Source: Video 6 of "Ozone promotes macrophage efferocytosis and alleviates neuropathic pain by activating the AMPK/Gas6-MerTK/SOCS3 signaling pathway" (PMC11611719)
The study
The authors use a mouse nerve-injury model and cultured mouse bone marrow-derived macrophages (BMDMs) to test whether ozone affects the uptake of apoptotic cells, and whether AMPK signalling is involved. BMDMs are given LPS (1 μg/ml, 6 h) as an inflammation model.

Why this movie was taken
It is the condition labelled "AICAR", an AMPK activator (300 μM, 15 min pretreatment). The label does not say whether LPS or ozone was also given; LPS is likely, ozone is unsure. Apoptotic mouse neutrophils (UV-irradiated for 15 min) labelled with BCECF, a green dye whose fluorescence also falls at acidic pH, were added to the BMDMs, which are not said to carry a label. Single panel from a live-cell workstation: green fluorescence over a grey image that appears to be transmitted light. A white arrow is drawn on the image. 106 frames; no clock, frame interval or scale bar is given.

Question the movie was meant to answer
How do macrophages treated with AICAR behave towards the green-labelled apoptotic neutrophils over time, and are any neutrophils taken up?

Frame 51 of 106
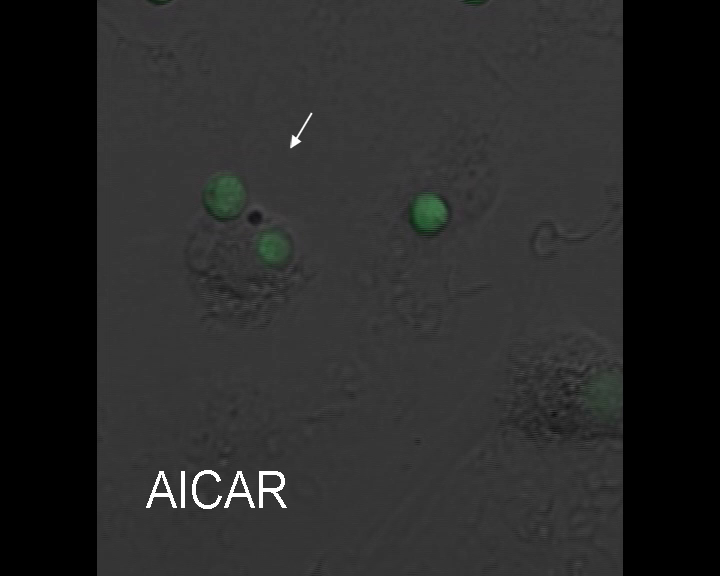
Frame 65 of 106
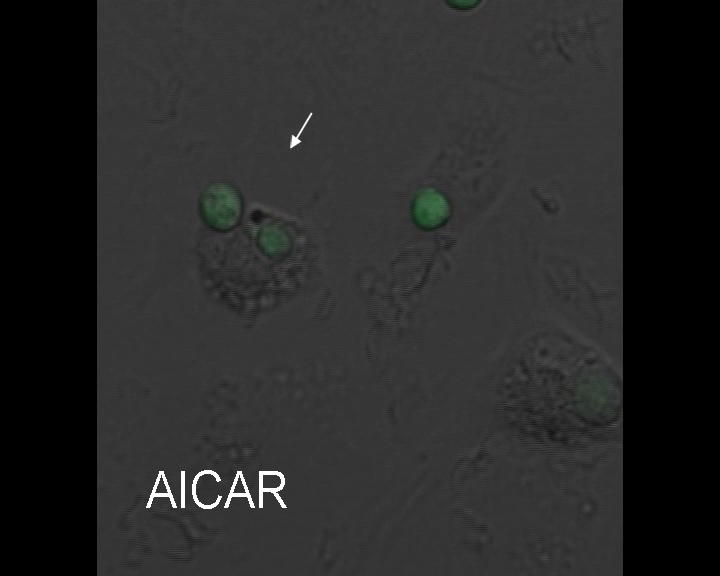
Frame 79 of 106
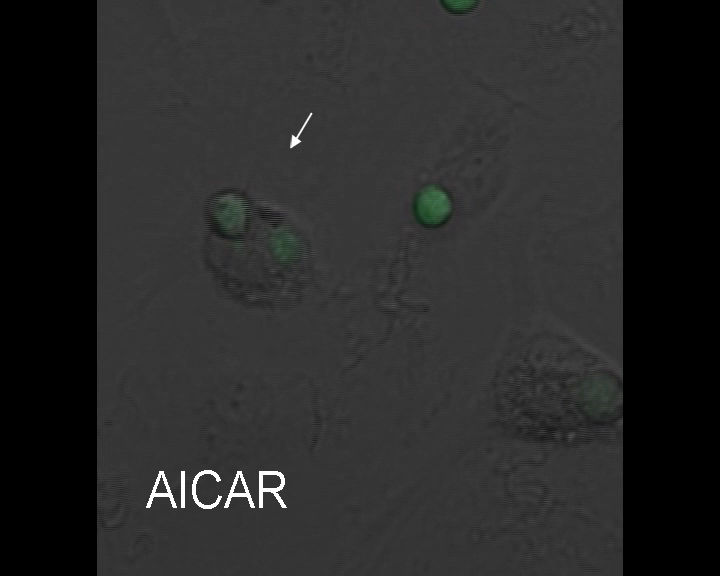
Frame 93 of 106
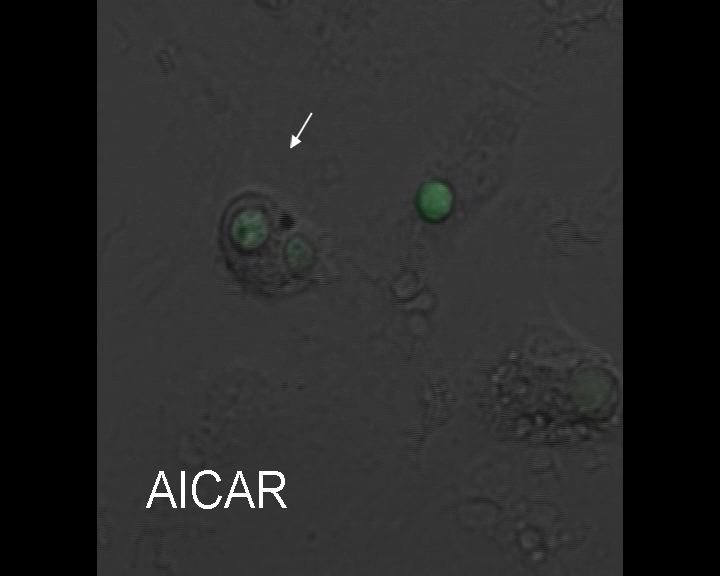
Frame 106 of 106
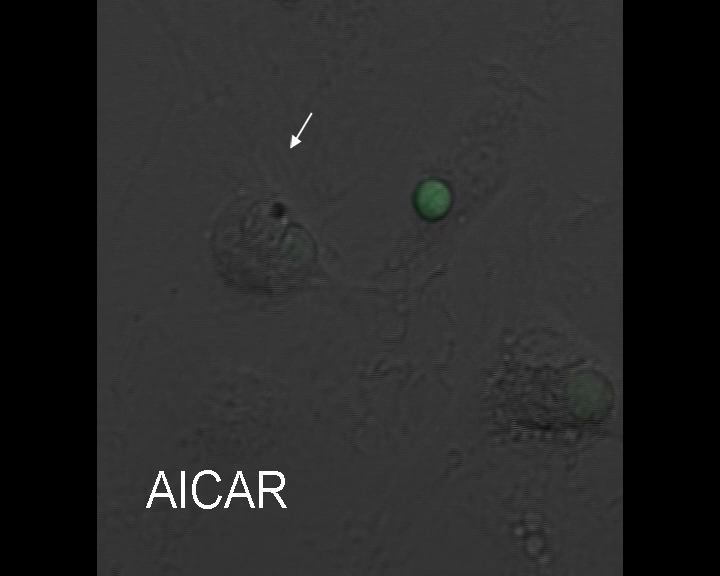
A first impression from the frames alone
Corpse label spreads beyond its old outline before disappearing. At frame 97 the label is compact. At frame 100 it is fainter and fills a wider round area, and by 103 it is gone with a faint round outline near the same place. This could be corpse membrane rupture that releases dye into a larger phagosome, corpse swelling, or defocus. Because the round outline could also be the host nucleus, dye escaping into host cytoplasm and nucleus is a more speculative alternative. The notes compare a similar spread in the LPS+ozone sister movie.

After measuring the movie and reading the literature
Swallowed dead cell abruptly loses its green dye
A dead cell inside a macrophage lost its green dye within about four frames without the dye visibly reaching past its outline; seven of about fifteen dead cells followed lost their dye this fast, one with no macrophage visibly around it, so a leaking dead cell is the likely but untested cause.

The mechanism cannot be settled here: no membrane-integrity dye, phagosome marker or z-stack exists. What can be tested is whether the label spread.

In the AICAR movie one macrophage holds two green apoptotic neutrophils. The upper one's summed green runs 16526, 8622, 6235, 1472, 0 over frames 98-102, while a free corpse stays nearly constant and background brightness does not change. The loss is real. The spread past the old outline is not: the edge stays at about 24 px, rim signal falls, and fixed-threshold area shrinks. The profile does flatten slightly, more than my recompression control reproduced, and host structures soften modestly in the same frames, so a small focus contribution is likely.

The lower corpse in the same macrophage loses about 90% of its label in one frame, 104 to 105, leaving a round outline. Counting all movies, 7 of about 15 corpses followed lost about 90% or more within one to four frames, in 3 of 6 movies. None of the 6 with full profiles gained light outside its edge; the shape widened in 3 of 7. One of the 7 has no macrophage visibly around it; it loses its refractile rim and becomes a pale ghost.

I read this as failure of the neutrophil's own membrane, as in secondary necrosis, with soluble dye escaping: about 50%. Evidence against a uniform rule is substantial. At least three corpses fade slowly. Clear enlargement before the drop occurs in 3 of 7, and brightening in 2 of 7, both in one macrophage that was changing shape. Video 4's field refocuses one frame after its event, and another corpse there brightens and dims strongly while moving. The uneaten-looking case is a single corpse, so digestion of the corpse membrane inside the phagosome remains open for internal ones (about 25%), as does acid quenching (about 13%). Escape into host cytoplasm has no support: sampled host areas stay dark, though dilution in the dim main-movie event could be invisible.

Corpses in Videos 7 and 8 keep their label, but one field per condition supports no statement about AMPK or ozone.

The source paper scores uptake from stills and does not describe label loss. The nearest opened paper shows corpse membrane breakdown in worm phagolysosomes, with reporters filling the lumen, which is not seen here. Secondary necrosis with membrane failure is established. What remains is a descriptive case, with one caution, by inference: vanishing BCECF alone does not prove digestion.

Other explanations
1. Phagolysosomal breakdown of the corpse membrane with dye filling the phagosome: about 25%. For: both main-movie corpses are internal; profile flattens in 3 of 7. Against: signal stays within the old edge in 6 of 6 profiles; 62% of the total is gone by f100; 1 of 7 fast losses looks uneaten. That single case does not exclude this for internal corpses, and acid quenching could hide a fill.
2. Abrupt acid quenching in an intact corpse: about 13%. Against: the uneaten-looking case (n=1); brightening just before loss in 2 of 7. No pH calibration, so not excluded.
3. Defocus or height change as the whole cause: about 8%. For: modest softening at f98-100; Video 4's field refocuses at f39, one frame after its loss (host sharpness 0.78 to 1.15); Video 4's lower-right corpse rises and falls strongly, 9375 to 43342 within f58-64, though it also moves at the field edge. Against: blur keeps total light and moves the edge outward.
4. Codec and display clipping exaggerate the flat look and the drop to zero but cannot spare neighbours.
5. Dye entering host cytoplasm or nucleus: about 4%. No green in sampled host areas in the main movie, Video 3 right and left, and Video 4 (all near 0). In Video 3 right, 40k lost units over a host of about 7000 px (my estimate) should have shown; in the dim main-movie event dilution could pass unseen.

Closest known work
Nearest opened: PMC11581207 (passages), worm polar-body corpse whose membrane breaks in the phagolysosome so that reporters disperse to fill the lumen. Same: internal corpse, sudden change of label at membrane breakdown. Differs: non-apoptotic, retained reporters, proven membrane loss; here no filling is seen and label is lost.
PMC10657445 (opened, passages): apoptotic cells lose membrane integrity in secondary necrosis with NINJ1 involved; swelling activates NINJ1. Same: the proposed cause. Differs: bulk Sytox/LDH assays, no macrophages.
PMC11024195 (opened, passages): green reporter quenched in acidic phagosomes; supports the quenching rival.
PMC7612538 (opened, passages): live tracking of uptake and acidification in fly; no rupture passage found.
PMC12401683 (abstract only).
Left as new: only the descriptive case, one-corpse-at-a-time fast BCECF loss in mouse neutrophil corpses; my searches found no such description.

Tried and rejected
Spread past the outline: 0 of 6 profiles. Global exposure step: median grey steady. Defocus alone: blur simulation, though softening is real. Dimming plus compression: explains most, not all, of the flattening. Host entry: no green. Treatment effect: not claimed, one field per condition. Failed or unused: Video 5 arrowed-corpse track empty; first Video 4 lower-right track missed the cell, repeated; Video 8 saturated, area unused; Video 5 top corpse moves and overlaps; Video 3 bottom track confounded by motion. Videos 1 and 2 not opened (limit 5).

